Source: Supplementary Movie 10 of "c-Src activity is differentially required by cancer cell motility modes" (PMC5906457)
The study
The authors change Src activity in human BRAF V600E mutant melanoma cells (A375) with drugs or Src mutants and film the cells on adhesive or non-adhesive surfaces, in collagen, or squeezed under a slab of PDMS.

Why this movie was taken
It examines a cell expressing c-Src Y529F, an open, constitutively active form of Src, under high confinement (about 3 µm, set by beads under the PDMS). Spinning disk confocal, a single ventral plane. Two greyscale panels show the same cell: left, EGFP-c-Src Y529F (where the active Src is); right, FusionRed-F-tractin (reports F-actin). The clock runs from 0 to 148 min over 75 frames, about 2 min apart. No scale bar is visible.

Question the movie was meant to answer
How do cell shape, blebs, F-actin and cell movement behave over time in a confined cell with high Src activity?

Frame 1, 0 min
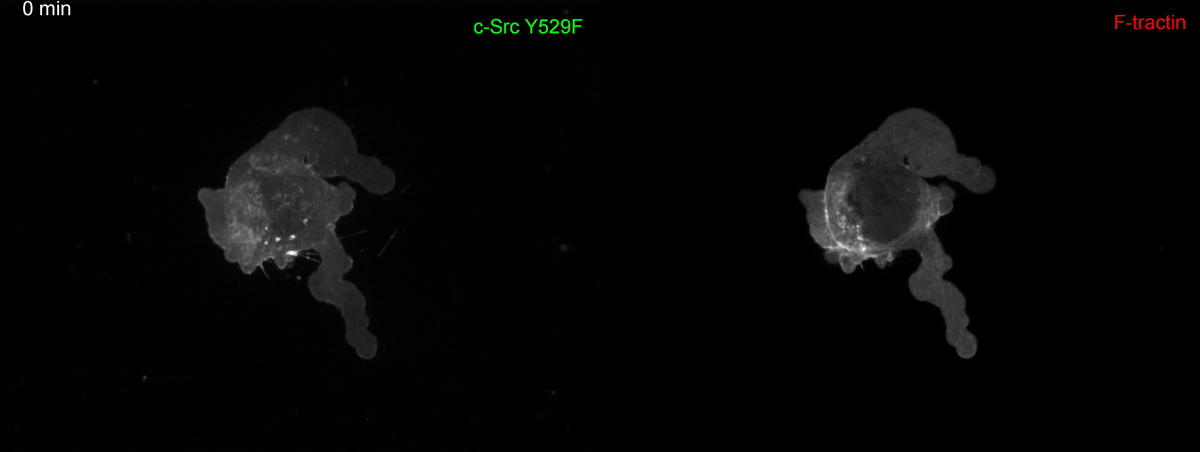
This melanoma cell is already blebbing in several directions at once, with no single leading edge. Normally a contractile actomyosin cortex, tethered to the plasma membrane, holds the cytoplasm under pressure; where the cortex tears or detaches, pressure inflates a bleb, and a new cortex then assembles beneath its membrane and can pull it back. In other confined cells, one large, stable bleb with cortical actin flowing rearward can drive movement with little adhesion. Src, a membrane-anchored kinase, remodels adhesions and actin regulators, and Y529F removes its autoinhibition, so the movie asks whether high Src activity changes bleb behaviour and migration under a roughly 3 µm ceiling.

F-tractin marks a strong actin arc beside the nucleus, with a dimmer lobe bulging beyond it, as expected if membrane has ballooned off an older cortex that stays behind at the bleb base. Small blebs crowd the neighbouring margin, while a broad, smooth lobe and a long, beaded extension hold only diffuse signal, so they are poor in dense actin bundles. Active Src lines the membrane faintly but is brightest in a broad, mottled patch beside the nucleus, on the same side as the actin arc, with a few separate bright puncta at the nucleus; both are probably internal membranes such as endosomes. Its bright streaks and thin fibres at the ventral edge suggest some residual adhesion. Whether the cell moves cannot be judged yet.

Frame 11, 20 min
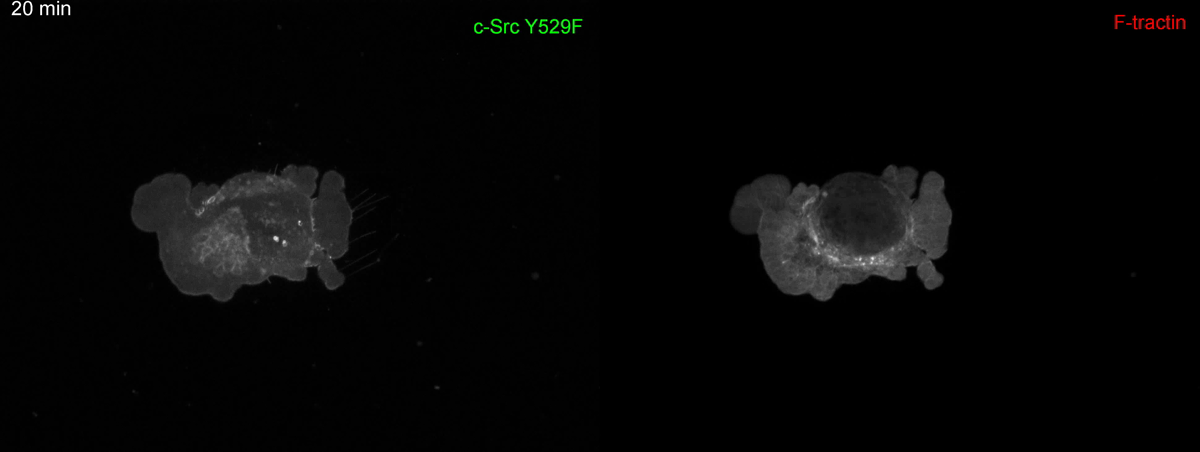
The cell keeps making and withdrawing blebs without settling on one front, so its contractile pressure is being spent in changing directions. The broad lobe and the long, beaded extension were both transient: the extension had mostly retracted by 4 min, and other lobes then ballooned out from nearly every side, each lasting only minutes. The nucleus shifted by only a fraction of its diameter, so vigorous blebbing has produced little net movement so far.

F-tractin marks strong actin around and beneath the nucleus, while the newest lobe, on the side away from the fibres, stays dim and its neighbour carries a brighter mesh. This fits cortex rebuilding inside older blebs, where myosin probably drives retraction.

Thin fibres carrying active Src now extend past the margin, across ground a lobe occupied at 16 min. They are probably retraction fibres, strengthening the case for residual, weak adhesion. Src puncta persist beside the nucleus, and more Src lines the base of the adjacent lobe, perhaps in folded membrane.

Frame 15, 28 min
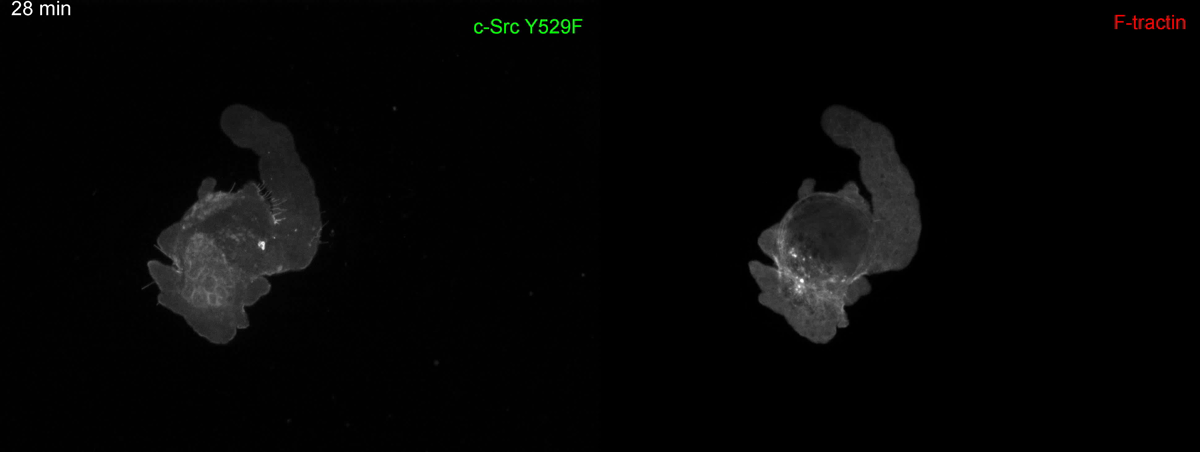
The cell has redirected most of its outflow into one side, apparently emptying one lobe to fill another. By 24 min, the broad lobe beside the nucleus had budded a dim new lobe, with F-tractin still marking the older cortex as a line at its base. That bud had collapsed by 26 min, as a large lobe burst out across the nucleus. In the next 2 min its tip advanced more than a nuclear diameter, becoming a curved arm while the opposite lobe shrank to a crumpled, angular margin. Contraction there probably squeezed cytoplasm across.

The arm has only diffuse F-tractin and scalloped sides, suggesting bleb-upon-bleb growth rather than actin polymerisation pushing its tip. Since 20 min the nucleus has moved almost half its diameter away from the arm, toward the side where actin puncta cluster, so cytoplasm and nucleus are going opposite ways and the arm is not leading the body.

On that same side, the patch of active Src has resolved into a honeycomb of small rings, which probably outline packed vesicles or vacuoles. Active Src also marks fibres at the arm's base, where earlier lobes had retracted; the arm probably inflated over them, and they have not visibly anchored its tip.

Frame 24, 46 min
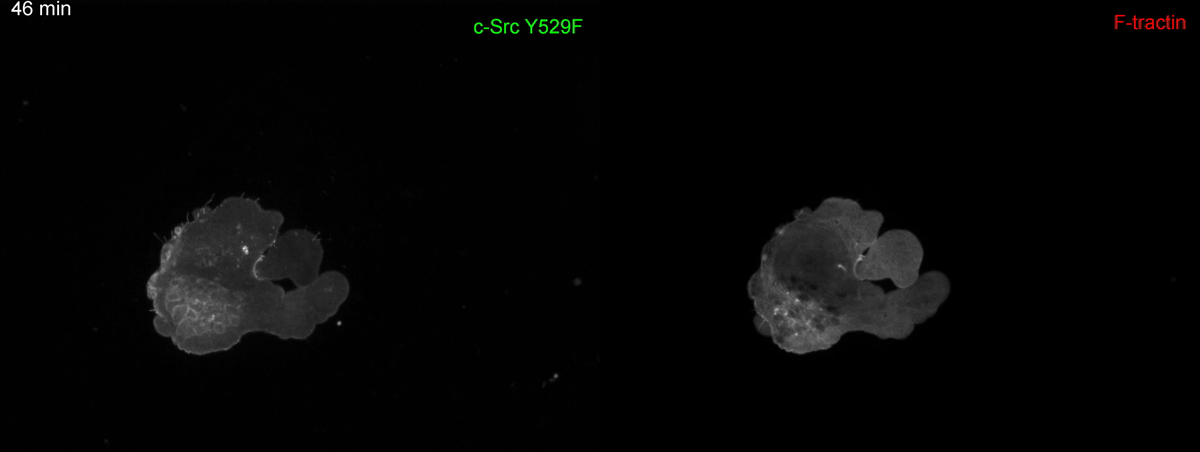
The cell still does not hold a front: the arm that took most of its outflow at 28 min lasted only minutes. By 32 min it was shortening while a neighbouring lobe burst past the nucleus. That second lobe thinned into a beaded chain by 34 min, hung on a narrow neck at 36 min and had largely withdrawn by 44 min. Meanwhile the first site shrank by 36 min to a compact lobe with brighter F-tractin, a broad lobe filled beyond the actin-rich pole at 38 min, and the first site ballooned again by 40 min, suggesting its rebuilt cortex gave way or detached again.

Between 44 and 46 min a crescent lobe collapsed as a new arm grew from the opposite side, again consistent with displaced cytoplasm. F-tractin and active Src now line the neck of the adjacent club-shaped lobe, where cortex probably constricts it. Short Src-bearing fibres fringe the vacated margin, probably retraction fibres.

Actin puncta and the active-Src honeycomb stay at one pole of the nucleus. The nucleus has moved about another third of its diameter toward that pole and now lies just over one diameter from its starting point, so the cell is creeping toward its actin- and Src-rich side although its blebs point everywhere.

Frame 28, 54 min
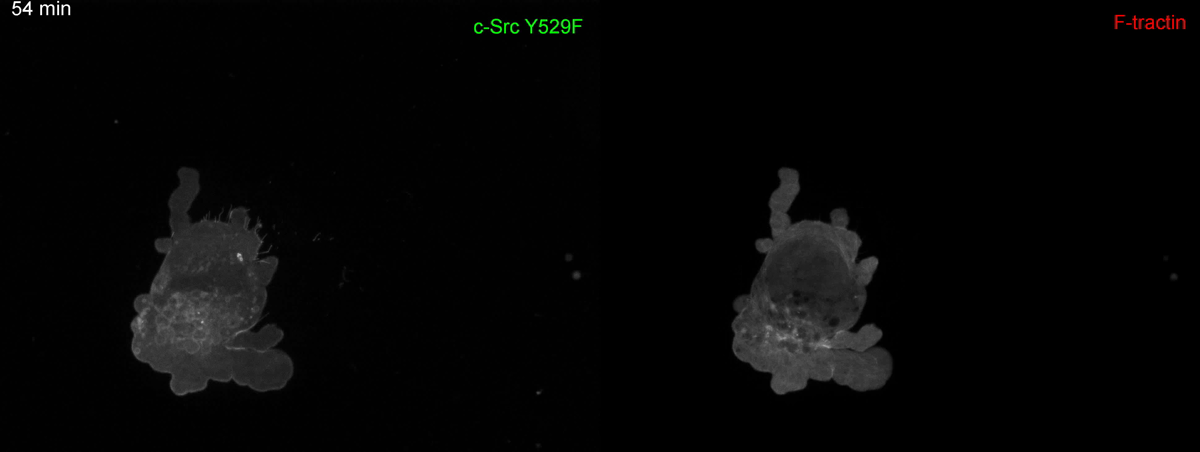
The cell now shows the bleb cycle quite directly: cortex gathers around a lobe, then the lobe disappears. The club-shaped lobe had a distinct F-tractin rim at 50 min as it shrank, and by 52 min only a small bud remained; the collapsing arm beside it also broke into small, actin-rimmed lobes. This supports cortex reassembly followed by retraction, probably powered by myosin. Fresh lobes ballooned from the opposite flank at 48–50 min, then from the collapsed arm's site by 52 min, reaching a broad, dim lobe now.

Long fibres carrying active Src trailed beyond the shrinking arm at 48–52 min and were largely gone by 54 min. Arms may therefore attach briefly, but too weakly to pull the cell forward.

A beaded extension withdrew by 50 min, and one regrew nearby by 52 min and persists, so that patch may be a weak spot in the cortex. The lobes capping the nucleus have since collapsed, leaving short fibres. The nucleus has barely shifted, and its adjacent actin-rich pole persists.

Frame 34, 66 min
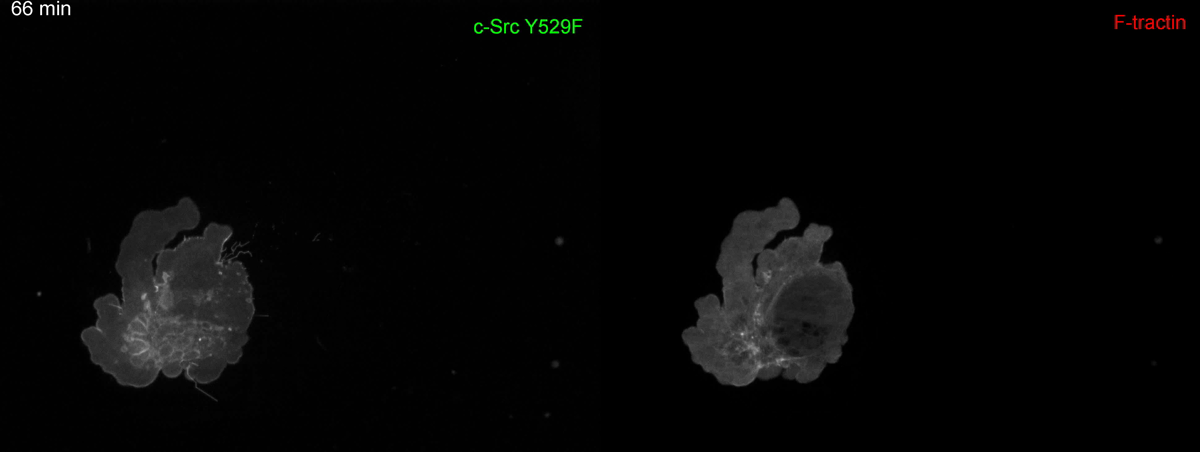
The cell is still trading one front for another, and the contraction-driven exchange of cytoplasm seen earlier probably continues. The beaded extension had largely collapsed by 58 min, as an arm curled out on the same flank. A second arm burst from the actin-rich side by 60 min and widened into a lobe by 62 min. By 64 min that lobe had collapsed into a taut, angular margin lined with F-tractin, while a large, dim lobe swept around the opposite side. The swept lobe is now narrowing.

Bright F-tractin at the necks of shrinking lobes (58, 60 and 62 min) suggests local constriction. Active Src traces separate bright loops where lobes collapsed, most clearly at 56 and 64 min; newer lobes probably fold the slack membrane inward, bringing Src with it. These differ from the persistent Src honeycomb beside the nucleus, whose rings are now coarse and are probably internal compartments.

The nucleus has moved about half its diameter toward the actin-rich pole, which now lies more to its side, and about 1.6 diameters since the start. Movement is slow but keeps one broad direction, while no single bleb leads it.

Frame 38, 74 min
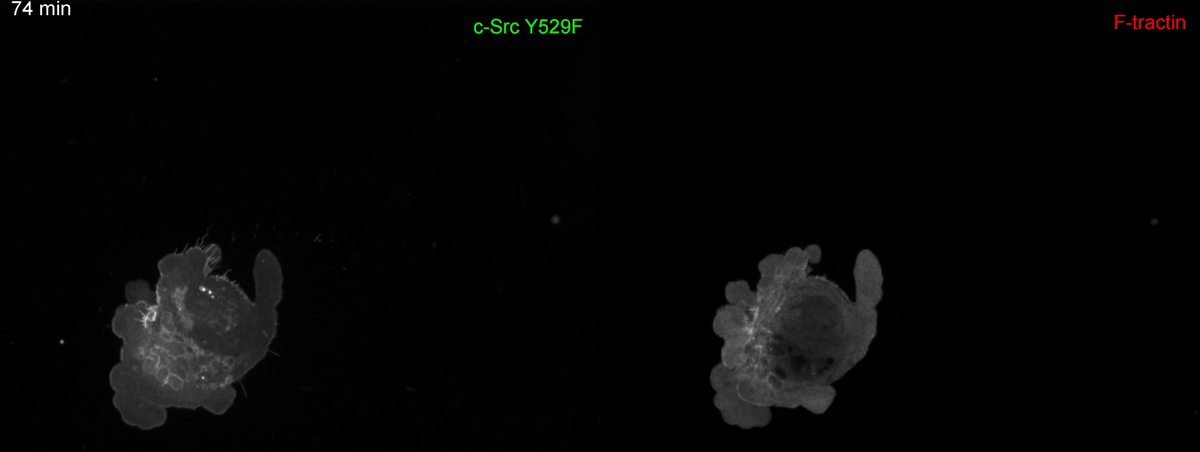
The cell still reverses its outflow within minutes, and this interval shows a particularly clear exchange. The swept lobe shortened by 68 min to a stub with a bright F-tractin rim and neck, then to a small, rimmed ball by 70 min, consistent with rebuilt cortex contracting around it. The flank beside the actin-rich pole then crumpled into an F-tractin-bright margin with a beaded remnant by 72 min, just as a broad, dim crescent inflated around the far side of the nucleus. By 74 min the crescent had narrowed, leaving a finger-like arm, while new lobes ballooned from the crumpled flank. Contraction there probably drove cytoplasm across before its cortex gave way again.

Active Src concentrates at that pinched site, perhaps in bunched membrane, and short, probably retraction, fibres fringe the vacated margin. Beside and beneath the nucleus, F-tractin-dark pockets have become more prominent, and the larger ones lie inside rings of active Src, as expected of vacuoles that exclude cytoplasm. Parallel actin bundles persist alongside the nucleus, suggesting a durable central cortex. The nucleus moved roughly a third to a half of its diameter onward, so the slow displacement continues through these reversals.

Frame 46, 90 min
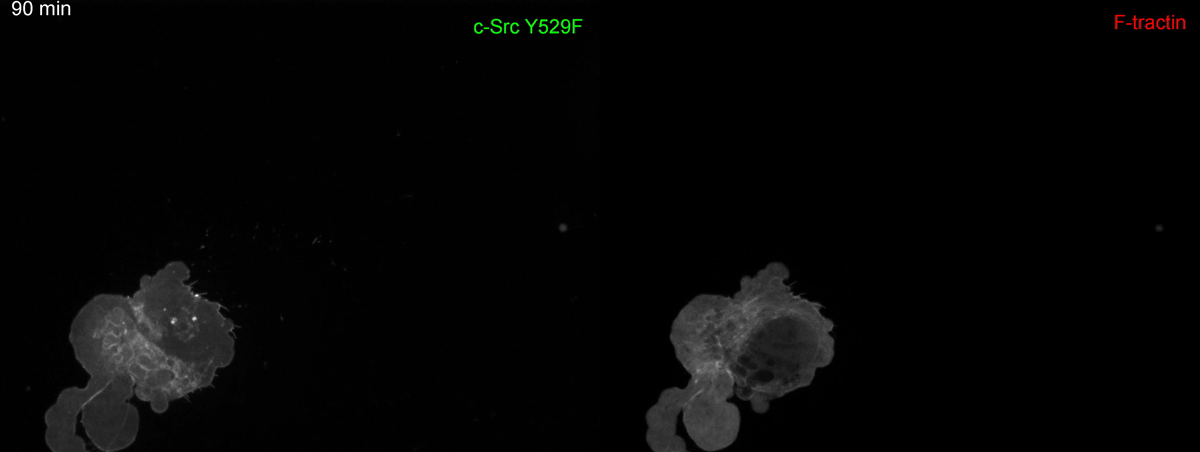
The cell is now biased toward one flank, and its body continues to creep that way. A long arm extended there by 76 min and left the field. It shrank to two lobes, with bright F-tractin at their shared neck, by 84 min, just as two arms burst from the opposite side. By 88 min those had withdrawn and the first flank had refilled, ending in two arms and a broad adjoining lobe. Contraction at the emptying side probably drove these exchanges.

The nucleus shifted by about a third of its diameter toward this repeatedly refilled flank, no faster than before, while active Src-bearing fragments stayed fixed on the glass behind. It now lies about two diameters from where it began. Repeated outflow may therefore drag the body along slowly, although no single front lasted.

An adjoining lobe shrank behind a straight F-tractin line by 82 min, leaving a spiky margin at 84 min, as rebuilt cortex would. Many active Src loops now enclose F-tractin-dark pockets. A ring of membrane around a space that excludes cytoplasm fits a vacuole better than a surface fold, although what fills them is not reported here.

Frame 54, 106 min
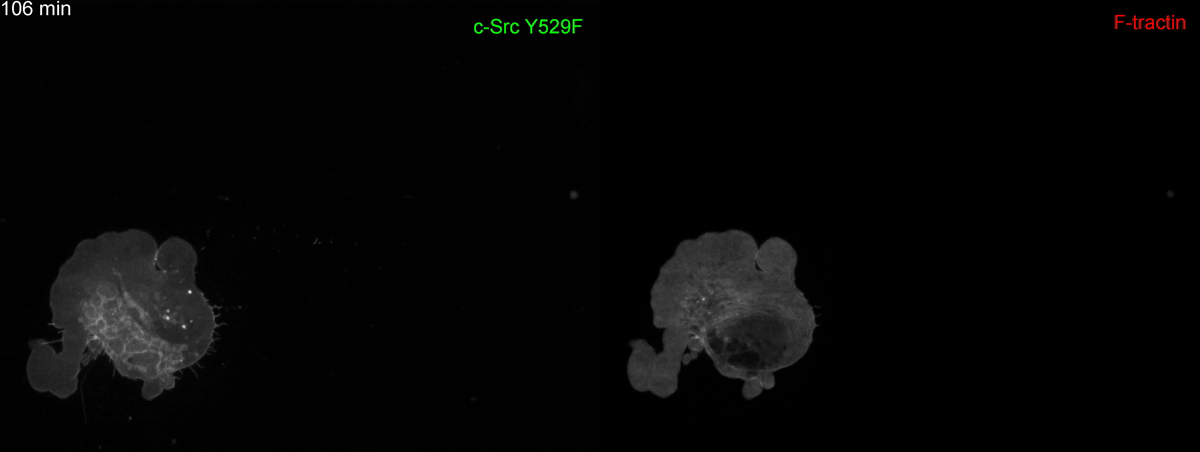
The cell reverses its outflow twice more, while its body keeps creeping. By 92 min the side opposite the repeatedly refilled flank had ballooned while F-tractin outlined a shrinking lobe and neck at that flank. By 96 min the flank held a small, F-tractin-bright lobe, and the opposite side carried two large, dim ones. Outflow then switched back: by 100 min two long arms had grown from the flank, and only a beaded stub remained of the opposite lobes. The arms shrank by 104 min to one lobe behind a straight line of F-tractin and active Src, as the body rounded and a broad lobe spread. Rebuilt cortex contracting at each emptying site probably drives this.

Src-bearing fibres stayed on the vacated glass at 96 and 104 min, yet the arms withdrew, so attachment is probably weak. The nucleus moved a further 0.3–0.5 of its diameter, toward the side that holds the Src network rather than after any one arm.

The Src network and F-tractin-dark pockets persist while lobes turn over, favouring vacuoles or internal membrane over transient surface folds.

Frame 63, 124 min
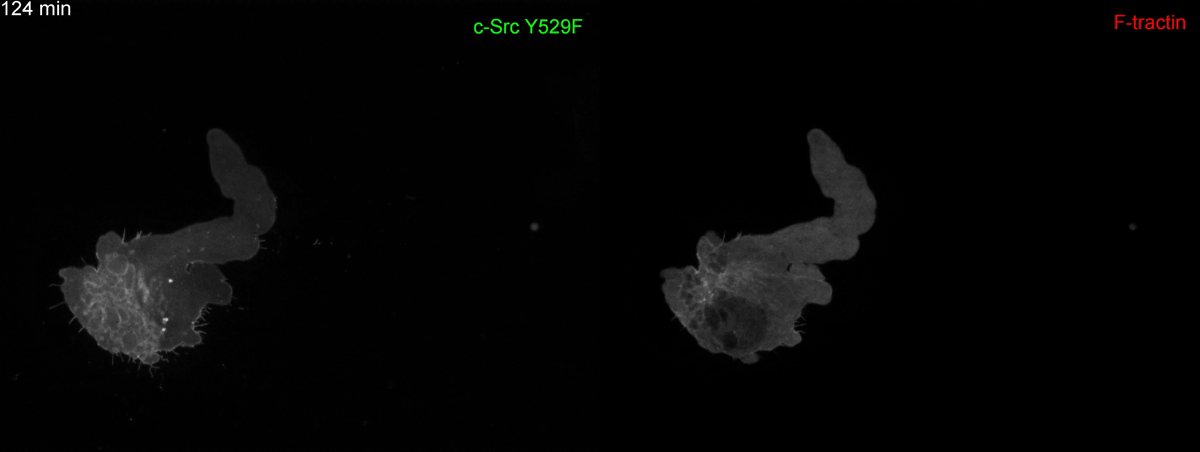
The cell again swings its outflow between opposite sides, ending unusually polarised. The thin arm beside the Src network lengthened by 108 min, then collapsed by 112 min into small lobes with bright F-tractin at their necks, just as a long arm burst from the far side. That collapsed flank then refilled with lobes and a beaded extension by 118 min while the far arm kept its bulbous tip, so the exchange is not strictly all-or-none. By 124 min the refilled flank had emptied into a taut, fibre-fringed margin, and a longer, dim arm had grown from beside the shortened one. Contraction probably drove this outflow.

Actin puncta crowd the emptied side, resembling the contractile rear of other confined blebbing cells, and actin bundles run from there toward the outflow side. Yet the nucleus shifted only about a quarter of its diameter and did not follow the arms, so polarity is not yet locomotion. This weakens my earlier idea that repeated outflow drags the body along.

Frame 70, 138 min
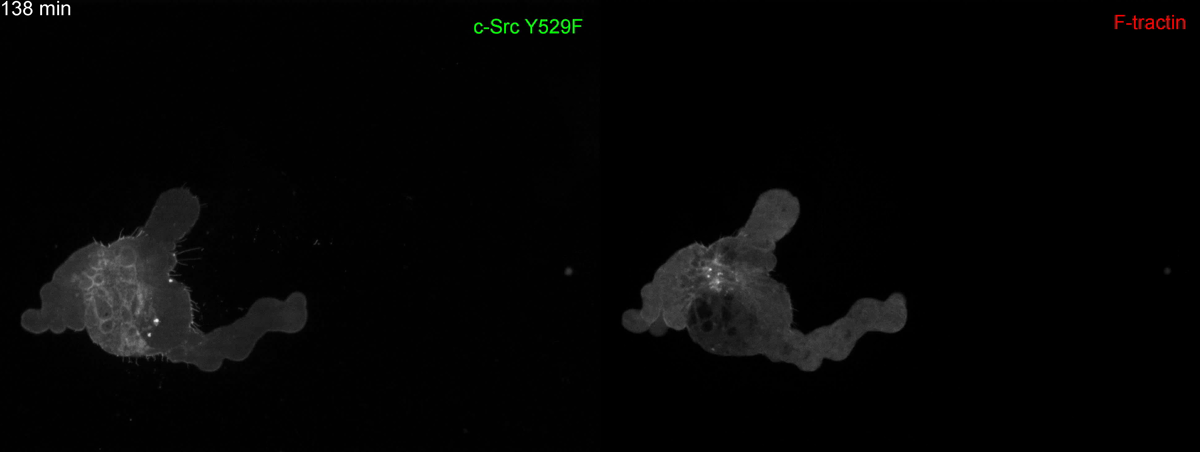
The cell loses its polarity almost at once: by 126 min its apparent rear was budding lobes again, and by 138 min three outflows coexist. The long arm mostly shortened and straightened from 128 min onwards, surviving as a rounded stub. Its slow withdrawal contrasts with a new arm beside the nucleus, which grew from small lobes at 134 min into a long, scalloped arm within 4 min. Its dim F-tractin and scalloped outline again suggest successive blebbing, probably fed partly by cytoplasm returning from the stub.

A club-shaped lobe present at 132–134 min had withdrawn by 136 min, leaving a forked, Src-bearing fibre, as a weakly attached retraction fibre would. The Src network side then ballooned by 138 min.

Actin puncta brightened into a compact cluster beside the nucleus as lobes formed around it, so my contractile-rear comparison now looks wrong; a central actin hub fits better. Src-rimmed, F-tractin-dark pockets are distinct, favouring vacuoles. The nucleus moved less than a fifth of its diameter, again toward the Src-rich side and away from both long arms, so the arms still do not pull the body.

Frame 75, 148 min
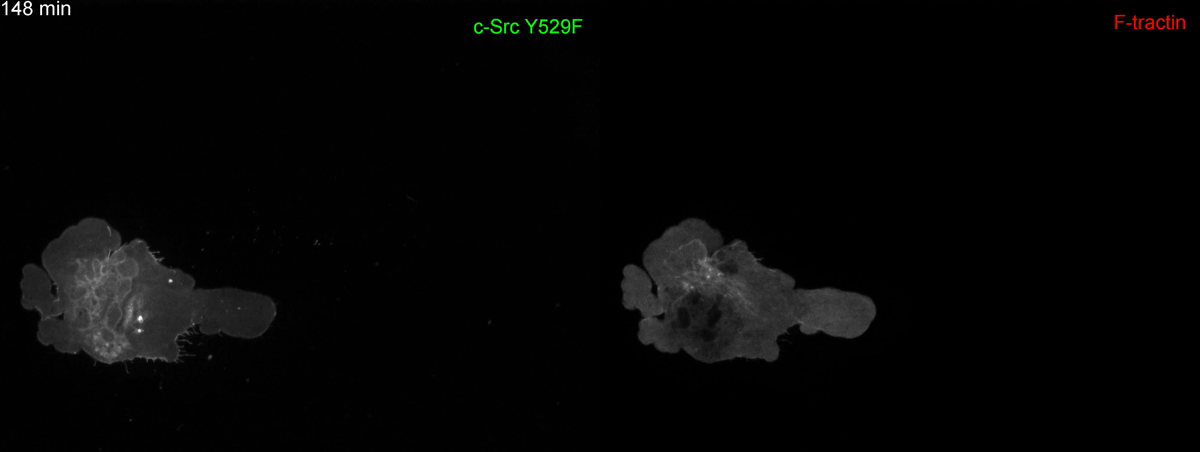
The cell again spreads its outflow over many small sites, ending the movie still blebbing without a single front. The rounded stub had withdrawn by 142 min, leaving Src-bearing fibres beside its site, while small lobes budded around the nucleus and actin hub. By 148 min a broad, dim lobe capped the hub, with an F-tractin line at its base marking the cortex it ballooned from, and a narrow-necked lobe bulged nearby.

The scalloped arm withdrew more slowly, straightening into a thick, smooth lobe with fairly even F-tractin, probably as new cortex pulled it taut. Actin bundles fan from the hub toward it, yet the nucleus shifted about a quarter of its diameter the other way.

The largest F-tractin-dark pockets within the nuclear shadow sit inside rings of active Src. Nucleoli would not carry a membrane-anchored kinase around them, so vacuoles pressed against or beneath the nucleus fit better.

Overall, this confined, active-Src cell blebs vigorously and exchanges cytoplasm mostly in place, while its nucleus creeps about 2.6 diameters in one broad direction. It never forms the lasting single bleb that drives fast confined migration in other melanoma cells. One cell alone cannot show that Src causes this.

